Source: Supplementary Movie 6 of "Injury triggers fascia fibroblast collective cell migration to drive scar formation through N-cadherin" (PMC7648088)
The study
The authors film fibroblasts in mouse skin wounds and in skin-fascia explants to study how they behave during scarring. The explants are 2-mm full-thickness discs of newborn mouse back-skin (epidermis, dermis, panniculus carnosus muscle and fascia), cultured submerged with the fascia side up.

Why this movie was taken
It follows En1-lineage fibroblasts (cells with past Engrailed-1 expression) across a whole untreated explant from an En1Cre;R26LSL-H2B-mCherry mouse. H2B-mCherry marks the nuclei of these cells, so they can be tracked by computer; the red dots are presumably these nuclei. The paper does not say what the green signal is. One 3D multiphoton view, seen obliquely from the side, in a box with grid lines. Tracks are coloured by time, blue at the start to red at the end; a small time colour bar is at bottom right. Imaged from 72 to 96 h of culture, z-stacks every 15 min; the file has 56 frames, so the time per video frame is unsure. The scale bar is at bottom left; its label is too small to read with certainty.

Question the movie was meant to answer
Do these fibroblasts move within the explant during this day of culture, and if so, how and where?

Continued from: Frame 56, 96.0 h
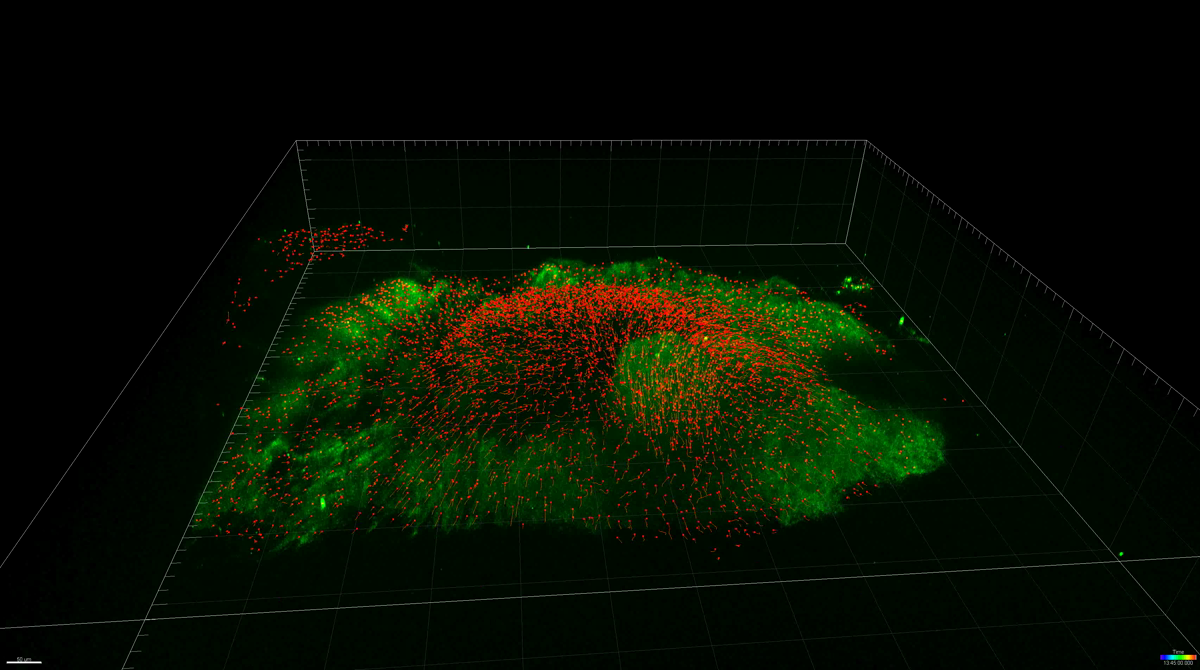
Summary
En1-lineage fibroblasts fill this explant, and their nuclei moved as neighbouring groups, mostly inward. The on-screen clock covers only 13 h 45 min, so the times below are clock times. Motion was fastest at the start: within 1 h 15 min, nuclei in one flank left parallel tracks, then slowed over the first 2 to 3 h to a steadier pace. The near margin and lobe side joined by 3 to 5 h, and cells beside the bright central patch by 6 h 30 min. A top-down recording of what appears to be the same explant (Supplementary Movie 5) shows the disc's outline shrinking by about a fifth overall, while the rim on the flank side stayed put. Between about 9 h and 9 h 30 min the patch and the tissue on its near side lurched toward the far edge by about one nuclear length. They did not return; the patch then probably moved in depth while gentler convergence continued to the end. Such coordination fits actomyosin pull shared through collagen or cell adhesions. That mechanism is inferred: the movie labels neither contractile machinery nor linkages.

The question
Yes, these fibroblasts move. They travel mainly inward, in local streams that converge near the middle of the explant, and not as independent wanderers. The 74.2 h frame shows the first fan, 80.3 h convergence from several sides and 89.5 h the result of the surge; 96.0 h still shows nuclei at the inward ends of short tracks. The movie answers "whether" and "where" clearly, but "how" only partly. Nuclei cannot separate crawling from carriage by contracting matrix, and the oblique view mixes depth with movement across the explant. In the companion explant treated with the N-cadherin blocker Exherin (Supplementary Movie 11), tissue converged at roughly a third to a half of this rate for the first 9 h. That fits published work in which blocking N-cadherin stopped the inward swarming of these fascia cells (PMC10461395), though it is one explant against one.

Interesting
First, rim fibroblasts on the flank side move far less than cells just inside them, while the other edges retract. A compliant layer, perhaps fascia, may slide over stiffer skin or be anchored on that side. I am confident of the difference, less so of the layering. Depth-resolved tracking with second-harmonic imaging of collagen would test it.

Second, at about 9 h the patch jumped while the flank, far arc and rim did not. The surge is clear and local, so it is not a shift of the whole explant; its cause is speculative. An attachment may have yielded under stored tension. Laser cuts near the patch and tracked matrix beads could reveal that tension, and depth profiles would show whether the patch then sank or rolled over.

Third, central cells joined the flow after the flank cells, in their direction. Pull may spread through matrix or cell contacts, though an attractant is possible. Confidence is moderate. Local myosin inhibition, or cutting between flank and centre, should stop recruitment if it is mechanical; blocking integrins alongside N-cadherin would help separate the routes.

